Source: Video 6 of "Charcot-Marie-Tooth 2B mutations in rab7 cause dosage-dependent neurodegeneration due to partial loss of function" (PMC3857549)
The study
Rab7 is a small GTPase that acts in endosomal maturation. Four human rab7 mutations (L129F, K157N, N161T, V162M) are linked to the inherited neuropathy CMT2B. The authors express Venus-tagged wild-type and mutant Rab7 in Drosophila and examine the proteins' location and function in sensory and motor neurons.

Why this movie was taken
It is one of a set comparing Rab7 variants live, in the eye and in photoreceptor terminals. This one shows photoreceptor axon terminals in the brain, in a cultured intact pupal eye-brain complex (20-30% of pupal development), expressing the CMT2B variant Venus-Rab7-V162M (green) with the lysosomal marker spinster, spin-RFP (red); overlap looks yellow-orange. Single panel, confocal resonant scanning at 63x. 3D stacks were taken every 30 s; pixel size in the original scans 0.096 µm. No clock or scale bar is visible in the two frames seen. A white arrow is drawn in the first frame; the caption does not explain it.

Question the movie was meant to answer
How is this Rab7 variant distributed in the terminals, and how do the green and red signals relate to each other over time?

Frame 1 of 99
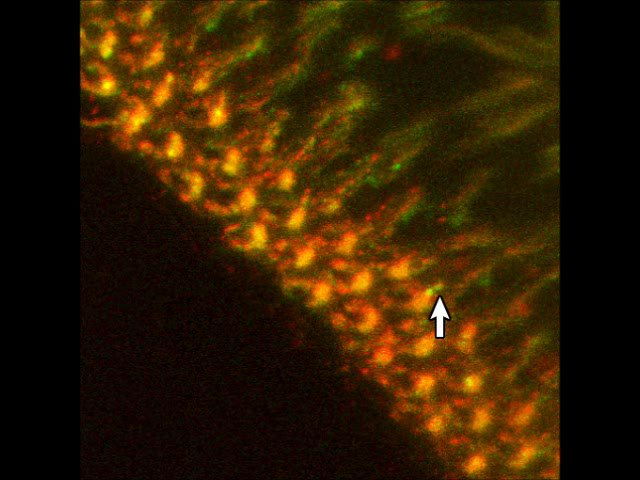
Photoreceptor axons from the eye are ending in the developing brain, and their terminals must dispose of used membrane and receptors far from the cell body. Normally, GTP-bound Rab7 sits on the cytosolic face of late endosomes and recruits effectors for transport and lysosome fusion; known from other neurons, much of this cargo travels back along the axon on dynein. Spinster is a late endosomal/lysosomal membrane protein, so spin-RFP marks the degradative end of the route. Biochemical work suggests V162M exchanges nucleotide unusually fast; the movie asks where this variant resides and whether it moves with spinster compartments.

At the start, Venus-Rab7-V162M and spin-RFP are both concentrated in the repeated, compact terminals bordering unlabelled tissue, and are fainter along the incoming axon bundles. The variant therefore reaches the terminals and accumulates alongside spinster. Overlap is incomplete: smaller profiles between the large terminals are spinster-rich, while a few spots, along axons and at the arrowed terminal's edge, are Rab7-rich with little spinster. Those are probably endosomes that have not acquired much spinster, though carriers or local Rab7 clusters are possible. Because a terminal packs many compartments closely, overlap there cannot prove a shared membrane; following whether spots move together will be a stronger test.

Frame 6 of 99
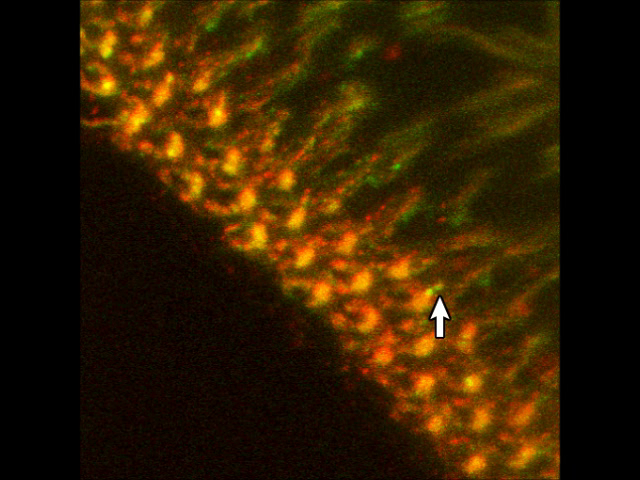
Nothing visibly changed in the terminals. The Venus-Rab7-V162M and spin-RFP compartments keep their shapes, positions and relative signal, including the small Rab7-rich spots along the incoming axons and at the edge of the arrowed terminal.

This should not be read as stalled traffic. Late endosomes and lysosomes in other living neurons usually jostle or move within seconds to minutes, yet here even the faint axonal profiles match, and the arrow stays in place. The opening image is therefore probably being held to point out the arrowed spot, so these frames may not cover the 2.5 minutes that the 30 s sampling would imply. They cannot yet show whether V162M compartments are stationary, or whether Rab7 and spinster share a membrane and travel together.

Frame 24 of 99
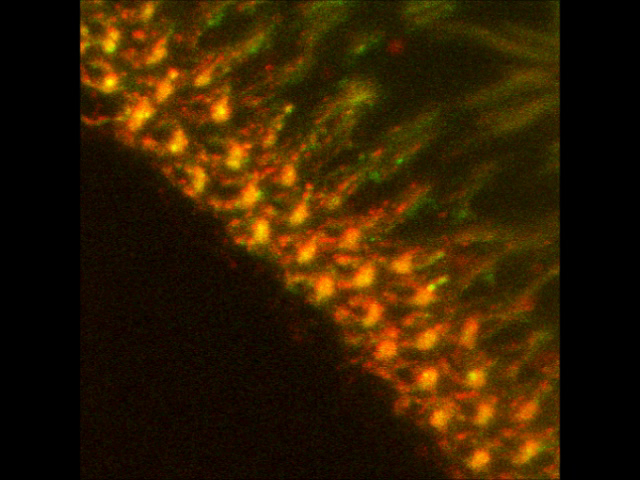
The photoreceptor terminals stay in place as units while the Rab7 compartments attached to them change shape. The opening view was held until now, so this is a single step between scans, about 30 s if none was skipped. At the formerly arrowed terminal, the Venus-Rab7-V162M signal has two parts: a compact spot on the terminal's edge, unchanged in brightness, and a second body just behind it on the axon. The second body has brightened and lengthened into a rod, and its centre lies slightly farther from the spot than before. A fainter Rab7-rich streak is now clearer beside the neighbouring terminal.

The rod has about twice the Rab7 of the terminal core relative to spinster, but a spinster-containing strand runs along it, so it is Rab7-rich rather than spinster-free. It is probably a tubule or elongated late endosome, or a short row of carriers, at the axonal exit of the terminal; one step cannot establish a direction, and a focus shift could contribute.

The large terminals keep both markers at similar levels, and two Rab7-rich spots along the axons move only with the slight drift of the whole tissue. Smaller spinster-rich profiles between terminals have rearranged, so the lysosomal pool is not frozen.

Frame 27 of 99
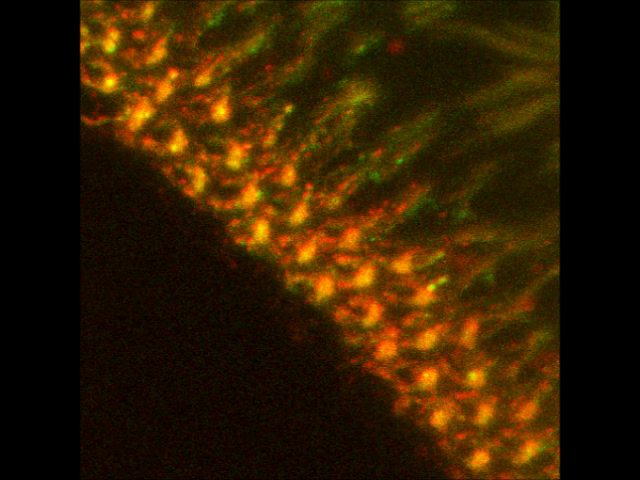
The photoreceptor terminals and their endolysosomal compartments show no visible change. The Venus-Rab7-V162M spot and rod at the formerly arrowed terminal, the fainter streak beside its neighbour and the Rab7-rich spots along the axons all keep their form and place, as do the small spinster-rich profiles that had rearranged earlier.

Even the faintest axonal texture matches, so this is probably one scan shown over several movie frames rather than a pause in traffic. The recording therefore advances in held steps, and frame number cannot be converted directly into 30 s intervals. This interval says nothing about whether the rod persists, which way its membrane moves, or whether Rab7 and spinster travel together.

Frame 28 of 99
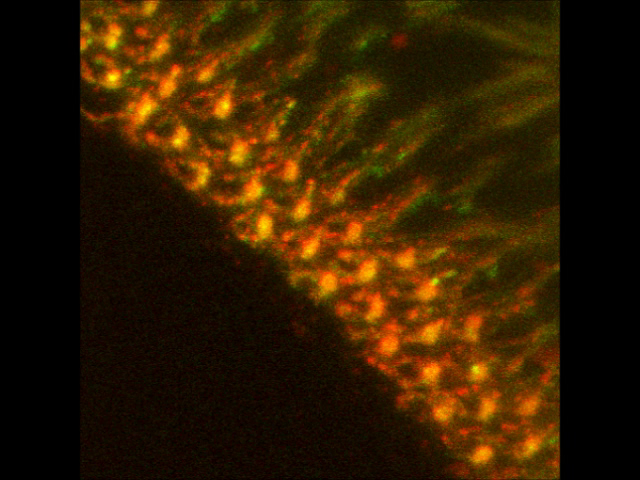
The Rab7-rich body behind the arrowed terminal's spot has shifted away from the terminal along the axon. All the terminals moved together, which is tissue drift, but measured from the compact Venus-Rab7-V162M spot the body's centre now lies clearly farther back, by about a fifth of a terminal's width in this step, and its leading end has advanced as well. A weak gap has opened between it and the spot, and it is dimmer. The spot stays on the terminal's edge.

Movement from the terminal toward the axon is the retrograde direction, so this could be a late endosome leaving the terminal or a tubule extending from it. A tilted axon segment sliding through focus could imitate it, and one axonal Rab7-rich spot also dims. The spinster-containing strand on the same path reaches farther back too, so the two markers may be advancing together, although the strand is less discrete than the Rab7 body.

Small spinster-rich profiles between terminals change shape slightly, independently of this body. The abrupt field-wide change supports the earlier idea that scans are held over several movie frames.

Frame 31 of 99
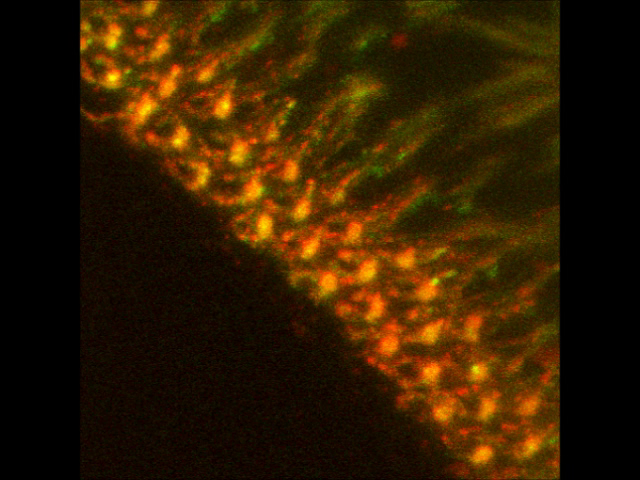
The terminals and their endolysosomal membranes show no visible change. The Venus-Rab7-V162M spot at the edge of the formerly arrowed terminal, the weak gap behind it, the dimmer Rab7-rich body on the axon and the spinster-rich profiles between terminals all match the previous view, down to the faint axonal texture. This is most likely the same scan still being held, so it does not show that the gap is stable or that the spot and body have parted.

The repeat does help with timing. The preceding view was also held for about four frames before one abrupt change, so that change was probably a single step between scans. If no scans were skipped, the body shifted along the axon and dimmed within roughly 30 s. That is slow for a motor-driven run, which in other axons can reach about 1 µm per second (PMC8321675), but it could be the average of short moves and pauses or the extension of a tubule. A focus change remains possible.

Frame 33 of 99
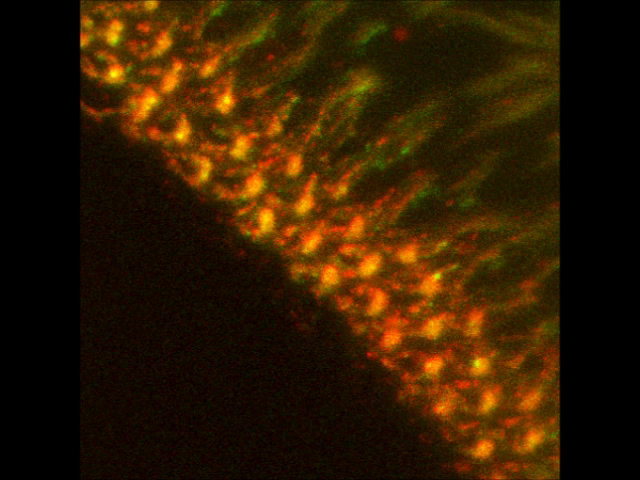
The Rab7-rich body behind the arrowed terminal keeps moving back along the axon while the terminal itself stays intact. In this new scan its centre and far end lie farther from the compact Venus-Rab7-V162M spot than before, and it has dimmed again, so a small bright tip now ends a thin, dim strand that runs from the spot. The body has not retreated in any of these scans, which favours directed movement away from the terminal over random jostling. The strand could be a tubule drawn out behind it or simply Rab7 along the axon; an axon tilting through focus is still possible.

The spinster-containing strand on this path has lengthened by a similar small amount, lying slightly to one side of the Rab7 tip, so joint advance is possible here. Elsewhere the two pools change separately: a small Rab7-rich patch on another terminal's flank dims, a spinster-rich streak beside the axons lengthens, and a spinster spot with little Rab7 becomes distinct among more distant axons. No Rab7-rich profile visibly converts to a spinster-rich one.

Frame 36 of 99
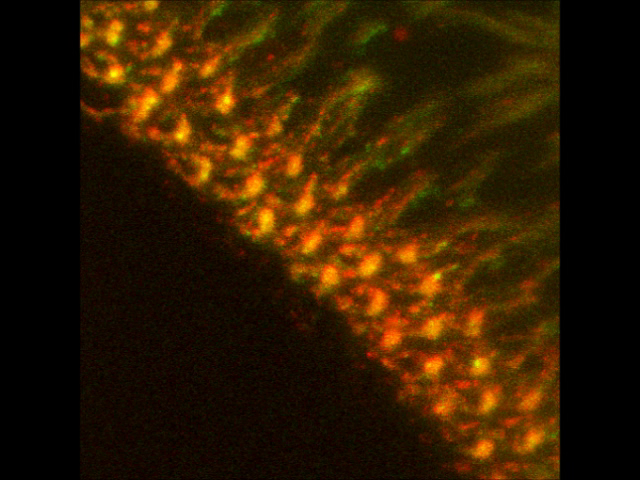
The photoreceptor terminals and their endolysosomal membranes show no visible change. The compact Venus-Rab7-V162M spot at the edge of the formerly arrowed terminal, the thin strand running back along the axon to its small bright tip, and the separate Rab7-rich and spinster-rich profiles among the incoming axons all match the previous view, down to the faint axonal texture. This is most likely the same scan still being held, so it adds no further step to the tip's outward movement, and the strand's attachment to the spot remains a probable reading.

The hold again lasts at least four frames. At roughly four to five frames per scan, and if no scans were skipped, the successive outward shifts of the Rab7-rich body are about 30 s apart. A body leaving in short steps, or a tubule growing, would suit that pace, with focus change still possible. Nothing in this interval tests whether Rab7 and spinster travel together.

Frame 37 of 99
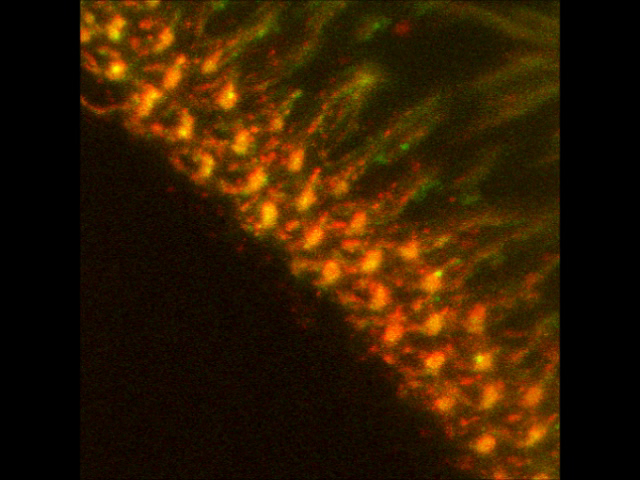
The Rab7-rich spot at the formerly arrowed terminal stays put while the body it trails has moved still farther back along the axon. In this new scan the compact Venus-Rab7-V162M spot sits on the terminal's edge, and the body is now a faint tip more than half a terminal's width beyond its opening position. It has dimmed almost to the level of the thin strand behind it, which makes the trailing signal look faded although the strand itself persists. The spot is probably a relatively stable endosome or Rab7 cluster held there, with a separate compartment or tubule tip moving retrogradely. The spinster-containing strand also extends farther out along this path, so the two markers may be moving on the same structure; focus change could still contribute.

Nearby, a spinster-rich streak beside the axons now looks like a row of separate spots, suggesting several lysosomal carriers, or one elongated compartment fragmenting. Two Rab7-rich axonal spots shift only with the tissue, so they have made no clear transport run. The terminals keep both markers.

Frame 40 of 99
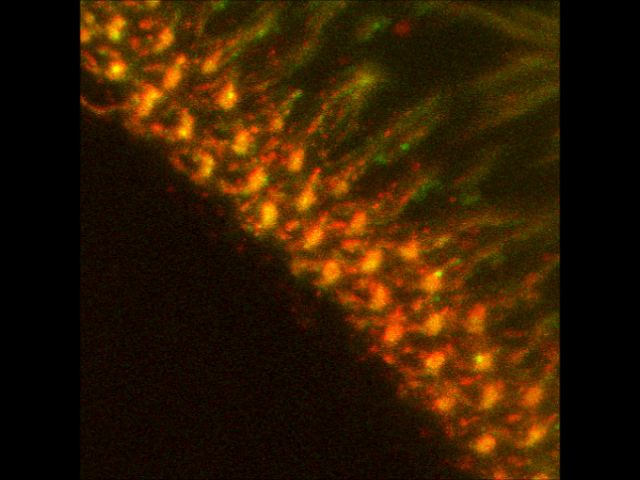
The photoreceptor terminals and their endolysosomal membranes show no visible change. The Venus-Rab7-V162M spot at the edge of the formerly arrowed terminal, the thin strand with its faint far tip, the row of spinster-rich spots beside the axons and the faint axonal texture all match the previous view. This is most likely one scan still being held, so the breaking up of the spinster-rich streak still rests on a single observation.

The still view does show that Rab7-rich, spinster-poor membrane takes more than one form. Some is in compact spots, but a larger, looser patch farther back along the axons has a faintly looped outline. That patch is probably a cluster of endosomes or a few enlarged ones with Rab7 on their surface, although out-of-focus membrane could look similar. Whether it moves or gains spinster cannot be judged without a new scan.

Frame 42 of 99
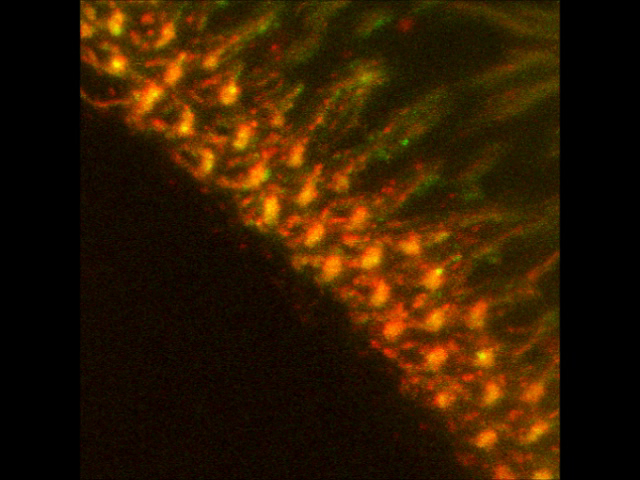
The Rab7-rich tip behind the formerly arrowed terminal has brightened again near the far end of its strand, while the compact Venus-Rab7-V162M spot stays on the terminal's edge. The tip lies only a little farther out than in the last scan, so its outward movement is slowing, and it is again a distinct body with a faint strand leading back to the spot. The movement across the scans has been in one direction, away from the terminal, which suits a late endosome moving retrogradely or the tip of a growing tubule better than unrelated carriers. The spinster-containing strand alongside has lengthened too and now ends level with the Rab7 tip, so the two markers appear to have advanced together here. Focus shifts along a tilted axon remain an alternative.

Rab7 signal does not change uniformly elsewhere: a patch on another terminal's flank becomes clearer, while a small spot just below the formerly arrowed terminal dims. The larger axonal patch has lost its looped look, which weakens my suggestion of enlarged endosomes. The brightest axonal Rab7 spot and a distant spinster-rich spot move only with the tissue. The terminals keep both markers.

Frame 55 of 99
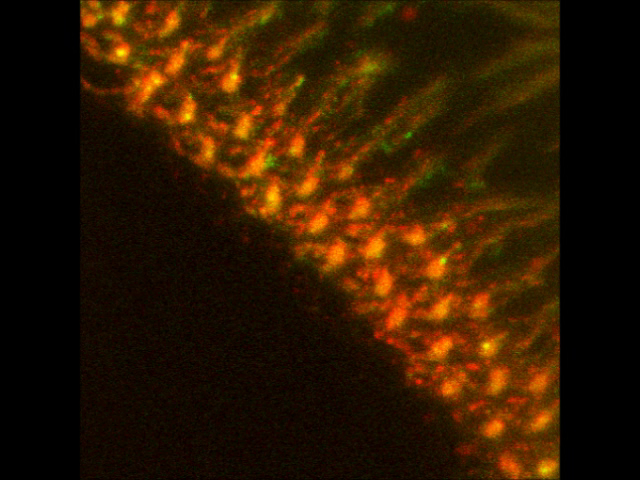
Rab7-rich membrane is building up on one terminal's flank, separately from its spinster-rich core. Over several new scans, the small Venus-Rab7-V162M patch there broadens outward and then looks uneven, remaining poor in spin-RFP. It probably represents late endosomes gathering or a compartment extending from the terminal, though membrane moving into focus could contribute. A second Rab7-rich focus brightens on a short axonal strand, where one had been bright earlier, and persists into the latest scan.

At the formerly arrowed terminal the compact spot endures, but the Rab7-rich tip behind it stops advancing, draws back slightly and dims, and the spinster-containing strand beside it shortens with it. The outward movement has therefore ended without carrying the membrane away up the axon, which fits a tubule that extends and partly retracts, or an endosome that stalls, rather than a long transport run.

The row of spinster-rich spots beside the axons resolves into one bright spot that then holds its place, probably by clustering or fusion, though some members may have left focus. The brightest axonal Rab7 spot and the distant spinster-rich spot follow tissue drift. The growing flank patch gains no obvious spinster, so over these scans Rab7 enrichment does not lead promptly to visible spinster acquisition.

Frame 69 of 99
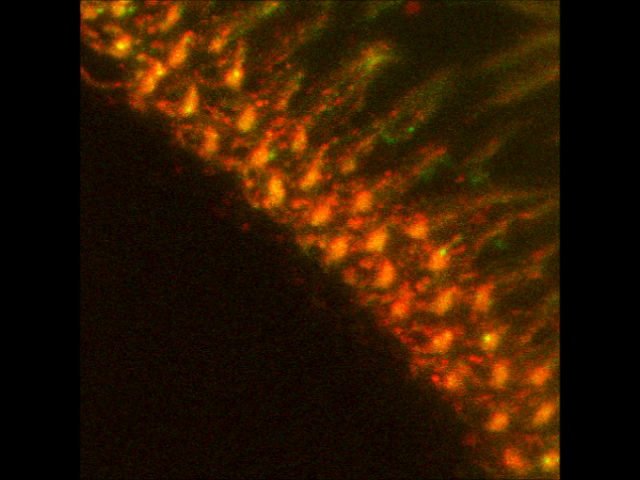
The Rab7-rich accumulations are proving reversible, while the terminals and the compact spot endure. On the terminal flank where Venus-Rab7-V162M had been building up, the patch stays through the next scans and then shrinks in the latest one, with no clear spinster replacing it. The axonal focus that had brightened also fades into a mainly spinster-containing strand. My reading of steady local build-up therefore needs softening: these are probably endosome clusters that gather and disperse, or membrane passing through focus.

The larger axonal patch regains a curved, partly looped outline over at least two scans, so the earlier loop was probably real. It could be a chain of endosomes, a bent tubule or an enlarged endosome's rim.

At the formerly arrowed terminal, the spot persists and the strand behind it stays continuous, dim and nearly constant in length, with spinster running along it. Its tip has made no further outward movement. Spinster-rich profiles between terminals rearrange around unlabelled spaces without following Rab7-rich membrane.

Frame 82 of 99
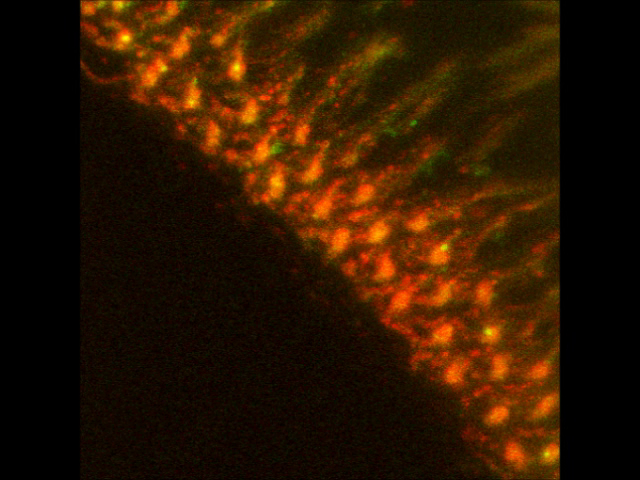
The Rab7-rich membrane on the terminal flank has regathered, so its shrinkage was brief. The Venus-Rab7-V162M patch enlarges again in the next new scan, persists, then spreads away from the terminal in the latest one, still poor in spin-RFP. Its repeated growth at one site favours a lasting endosome cluster that changes shape or exchanges members there, over unrelated carriers passing by. It also shows that this Rab7-rich state can last over many scans without visible spinster gain.

The larger axonal patch loses its loop and shrinks to a short segment, while the bright Rab7 spot beside it persists. The two are therefore probably separate compartments. At the formerly arrowed terminal, the compact spot remains and the dim strand behind it keeps its place, fading only slightly as Venus dims across the field.

Spinster-rich profiles between terminals rearrange independently, and some rings around unlabelled spaces become less distinct. Because the whole tissue shifts in the latest scan, a change in focal depth could explain part of the ring and loop loss, but less easily the flank patch's brightening. No new joint movement of Rab7-rich and spinster-rich membrane is seen.

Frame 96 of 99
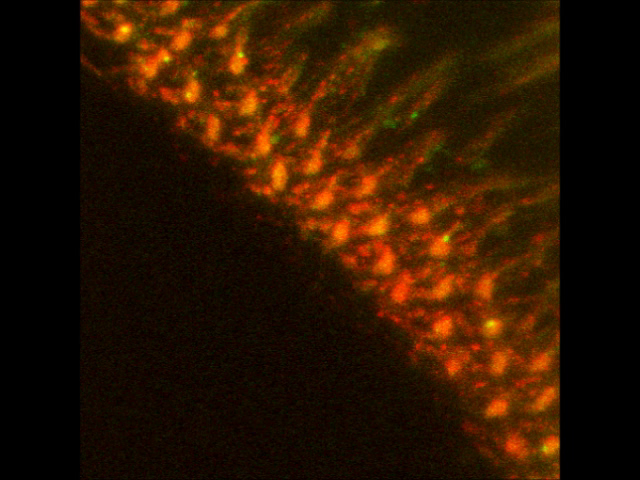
The Rab7-rich cluster on the terminal flank is dispersing again, while the compact spots persist. Its Venus-Rab7-V162M patch, broad at first, shrinks, briefly condenses into a small bright spot and then dims, with no spinster-rich compartment visibly replacing it. Repeated gathering and loosening at one site still fits endosomes clustering there, but these images cannot separate membrane departure from Rab7 release or movement out of focus.

The patch beside the bright axonal spot loosens and broadens, then contracts into a short segment; the spot itself only follows tissue drift. At the formerly arrowed terminal, the spot endures on the axon-facing edge. Small Rab7-rich spots also stand out at the edges of two other terminals, so compact Rab7 foci are not unique to that one.

Other axonal Rab7 signal fades as the tissue shifts, probably through a mixture of bleaching and focus. Spinster-rich profiles keep rearranging, without clear joint transport with Rab7-rich membrane in these scans.

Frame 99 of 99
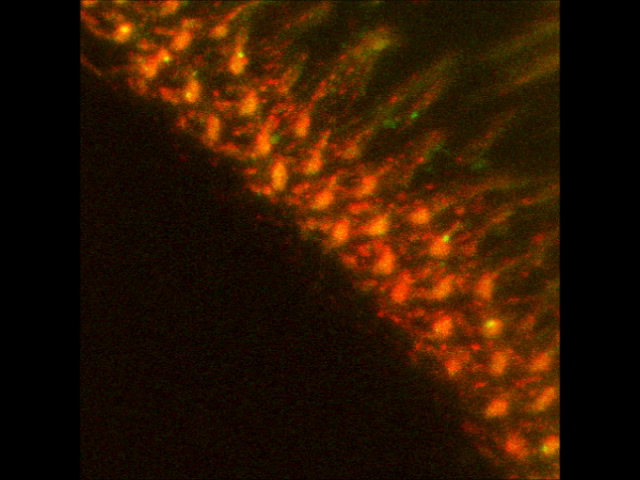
The photoreceptor terminals and their endolysosomal membranes show no visible change. The dim Venus-Rab7-V162M patch on the terminal flank, the compact spots at terminal edges and the short axonal segment beside its bright spot all match the previous view, as does the faint axonal texture. This is most likely the last scan being held, so whether the flank patch would disperse fully or gather again stays open.

Across the movie, the variant shows two arrangements. Most of it shares the terminals with spinster, as expected if it still reaches late endosomes and lysosomes, though crowding there prevents proof of a shared membrane. A smaller share occupies Rab7-rich spots that last and patches that gather and loosen without visibly gaining spinster. These are probably late endosomes before lysosome fusion, or Rab7 clusters. One Rab7-rich body moved away from the arrowed terminal along its axon together with a lengthening spinster strand, then stopped; this is the only candidate for joint movement, and brief runs between scans would be missed. Without wild-type Rab7 in the same movie, none of this can be assigned to the mutation.

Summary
Photoreceptor terminals clear used membrane through late endosomes, where Rab7 normally recruits transport and fusion machinery, and lysosomes, marked here by spin-RFP. Each scan is held for four to five frames after a longer opening hold, giving 18 scans, or about 8.5 minutes if none was skipped. Throughout, the terminals keep their arrangement and drift together, containing both Venus-Rab7-V162M and spinster. A smaller Rab7-rich pool lies at terminal edges and along axons. At the arrowed terminal a compact spot lasts to frame 99, while a second Rab7-rich body behind it moves back along the axon by a little over half a terminal's width (frames 1-46), dimming on the way, then draws back slightly and stalls as part of a dim strand. A spinster strand on the same path lengthens and shortens with it. On another terminal's flank, a Rab7-rich patch grows by frame 55, shrinks by 69, regathers by 82, then dims by 96. Spinster-rich profiles between terminals rearrange separately. The terminals' mixed pool is spatially steady, while the Rab7-rich membrane beside it remodels within tens of seconds to minutes.

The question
The movie answers this partly. Distribution is clear: V162M concentrates in terminals with spinster (frames 1, 28, 55, 99), with fainter axonal signal and distinct Rab7-rich spots and patches. Over time, overlap in terminals persists, compact spots endure, and the flank patch waxes and wanes without visible spinster gain (frames 55-96). One Rab7-rich body and a spinster strand advanced together away from a terminal (frames 1-50), the only candidate for joint movement; a tilted axon passing through focus could imitate it. No Rab7-rich membrane clearly converted into spinster-rich membrane. Crowding prevents proof of a shared membrane, and brief runs between scans would be missed. The companion wild-type movie also shows mixed terminals, Rab7-rich spots and a Rab7-rich axonal patch that changes shape, so these features are not evidence of a mutant effect.

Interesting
1. A Rab7-rich body leaves the arrowed terminal's edge in the retrograde direction over about two minutes, then stalls, while the compact spot behind it stays (frames 1-55). The displacement relative to nearby landmarks is well supported; whether it is an endosome or a tubule extending and partly retracting is a guess. Net movement this slow is unlike a sustained motor run, which in other axons can reach about 1 µm per second (PMC8321675). Faster imaging through full depth, with a dynein block and an endocytosed tracer, would decide.

2. The flank patch repeatedly gathers and loosens at one site (frames 55-96). This could be clustering endosomes or Rab7 cycling on and off membrane, plausible given the unregulated nucleotide exchange of CMT2B mutants (PMC5343860). I am moderately sure it is not all focus change. Photobleaching the patch, with an integral late-endosomal membrane marker and wild-type Rab7 for comparison, would separate these.

3. Rab7 signal in the terminals falls smoothly by a bit more than a quarter while spinster falls by only about 3%. The wild-type and K157N movies show a similar fall in the Rab7-to-spinster ratio over comparable times, so Venus bleaching is much the likeliest cause and real Rab7 loss is not needed. Several compact Rab7 spots fade less than the terminals around them, which could reflect exchange with unbleached Rab7 or simply focus. Photobleaching single spots, with fixed-tissue bleaching controls, would decide.

